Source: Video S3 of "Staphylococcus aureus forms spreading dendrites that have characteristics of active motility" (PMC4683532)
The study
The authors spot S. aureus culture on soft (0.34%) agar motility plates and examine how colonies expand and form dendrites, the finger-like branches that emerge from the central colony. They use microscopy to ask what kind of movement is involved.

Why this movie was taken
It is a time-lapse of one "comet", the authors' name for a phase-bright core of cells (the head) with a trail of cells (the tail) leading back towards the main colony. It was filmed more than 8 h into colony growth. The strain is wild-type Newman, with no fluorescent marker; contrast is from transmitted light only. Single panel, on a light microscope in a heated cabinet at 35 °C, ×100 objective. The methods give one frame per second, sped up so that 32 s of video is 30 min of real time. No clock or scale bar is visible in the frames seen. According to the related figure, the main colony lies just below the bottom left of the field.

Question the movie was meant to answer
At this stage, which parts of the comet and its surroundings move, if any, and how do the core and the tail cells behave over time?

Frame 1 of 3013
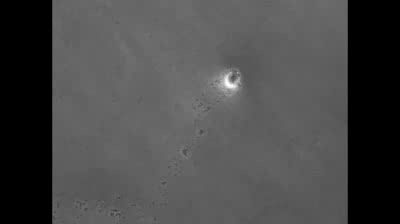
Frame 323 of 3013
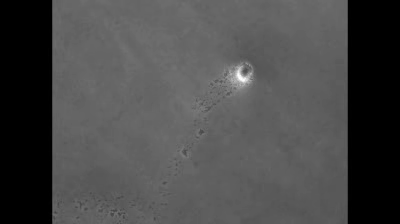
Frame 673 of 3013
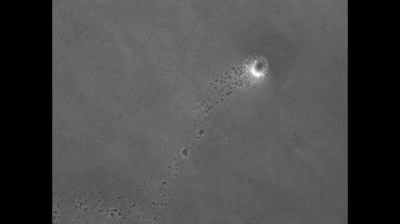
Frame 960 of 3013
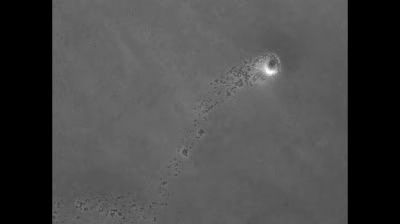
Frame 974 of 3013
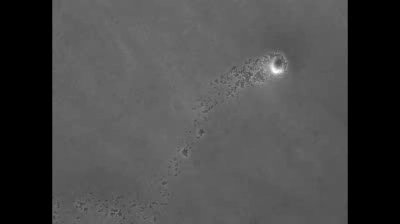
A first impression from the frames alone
Deposition passes through distinct stages along one path: isolated clumps, then two margins, then a full band. Seen: the oldest tail is a narrow line of single cells and clumps, much narrower than the head. The next stretch has cells mainly along two edges with a sparser middle, and from about frame 600 the core lays a nearly full band as wide as itself. Known: a receding or pinned contact line can leave edge ridges, and a thinning film can leave a continuous layer. Inference: the comet may have crossed a transition in shedding, through growth of the head, weaker internal cohesion, stickier cells or a changed film. This goes beyond 'the head sheds cells', because the spatial pattern of shedding changes in order. In situ growth of an initially sparse deposit could mimic part of it, but the margin-to-band change appears within minutes of the core passing.

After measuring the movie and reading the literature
Bacterial comet's trail thickens along its path
In one filmed crawling clump of Staphylococcus aureus, the trail laid before filming is about three times sparser than the trail laid during it, but the rise actually watched is only about 1.4-fold and a 'two-edged' stage in between could be neither shown nor ruled out.

What could not be tested comes first. The sparse old tail was laid before frame 1, so the core's speed then, and any cells lost since, are unknown; and the core's halo hides the place where cells are shed.

A comet is a slime-bound clump of S. aureus that moves over soft agar leaving cells behind. The first reader proposed three ordered ways of shedding: clumps, two margins, full band. In this one comet I can support the ends of that series but not the middle.

Ground seen 450 frames after the core had passed is 3.2 times denser than the old tail is at the end of the movie (95% 2.55-4.69). The clean old stretch is also narrower, about 13 px against 20-24 px, and in the second field the band is level. Growth in place would make older ground denser, so it is a poor explanation, although the old tail did grow 1.5-fold.

The rise while filming is much smaller. Later positions are 1.37 times denser than earlier ones (1.06-1.93), and 1.22 (0.99-1.48) if the first sites are dropped; the site-by-site trend is not significant. Core speed was flat to slightly up and the head's bright outline did not enlarge, so a modest rise in seeding per minute is likelier than not, no more. The rest of the contrast may owe something to a faster early comet, which the paper reports, or to tail cells that followed the head. Well behind the core the tail is still, by a test that recovers planted shifts, so loss would have to predate the film.

Two loose rows are visible at frames 205-400. None of 24 placement tests reached 0.05, but the test found a planted sparse middle in one strip and missed it in two. The margin stage, and with it the contact-line idea, is undecided. No cause was tested.

The black frame at 967 and its position jump do not change old-tail contrast. Video S2's comet does not repeat the order: its trail narrows from about 74-76 to 54-59 px. S1 has no comet.

All nine figures were viewed. Fig. 3 shows these stills without comment on the change; Fig. S2 and the later review say comets may seed few or no cells, or intermittently. What is left as new is a measured change along one comet's path: a modest new case of a published behaviour.

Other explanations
1. In situ growth of an equal deposit: about 5% as main cause. It predicts older = denser; the reverse is seen. It does add about 1.5-fold to the old tail in 27 min.
2. Same shedding, faster core before filming: about 35% as a large part of the old tail's sparseness. For: the paper gives 230-1200 µm/h, faster at earlier times, a range wide enough to cover a 3-fold difference. Against: speed within the movie is flat to 16% higher. Not testable before frame 1.
3. Old tail thinned before filming by cells following the core or by fluid: about 25% as a contributor. For: the paper says tail cells follow for a time; slanted tracks near the core in kymographs. Against: beyond about 32 px behind the core the tail shows zero block shift per 120 frames, by a test that recovers planted 1, 2 and 4 px shifts. That test would miss a few moving cells among many static ones.
4. Splice, halo or compression: about 5%. Old-tail contrast is unchanged across the splice.
5. Contact line leaving edge ridges, then a film: about 10%. The margin stage it needs is neither shown nor excluded.

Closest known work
PMC4683532 (source, opened): nearest. Same comet, and uneven or intermittent seeding is stated (Fig. S2B,C). Left as new: a measured 3.2-fold old-to-new contrast along one path, with the rise during filming only 1.4-fold. 
PMC5501909 (review by the same group, passages opened): says comets can move without a continuous trail, and likens them to Isosphaera and Pseudanabaena comets that seed cells behind; no change along one path in the passages read. 
PMC11323471 (passages opened): cites comets; no shedding pattern in the passages read. 
PMC8481357 (passages opened): moving Flavobacterium microcolonies that merge and split; no trail-density result in the passages returned. 
PMC9163176, PMC6289994, PMC7918930: search hits only, not opened.

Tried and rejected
Two-margin test: not significant, and the planted control shows it fails in the denser strips (0 of 20 twice), so it does not refute the stage. Pixel-weighted middle fraction (0.23-0.36 at s 130-152) points towards margins but treats pixels of one clump as independent and depends on the hand-drawn line. Head growth: not seen in visible outline. Slowing of the core: not seen within the movie. 'Several-fold rise while watched': withdrawn, the measured figure is 1.37. S2 automated tracking was confused by the surfactant front; column widths used instead.

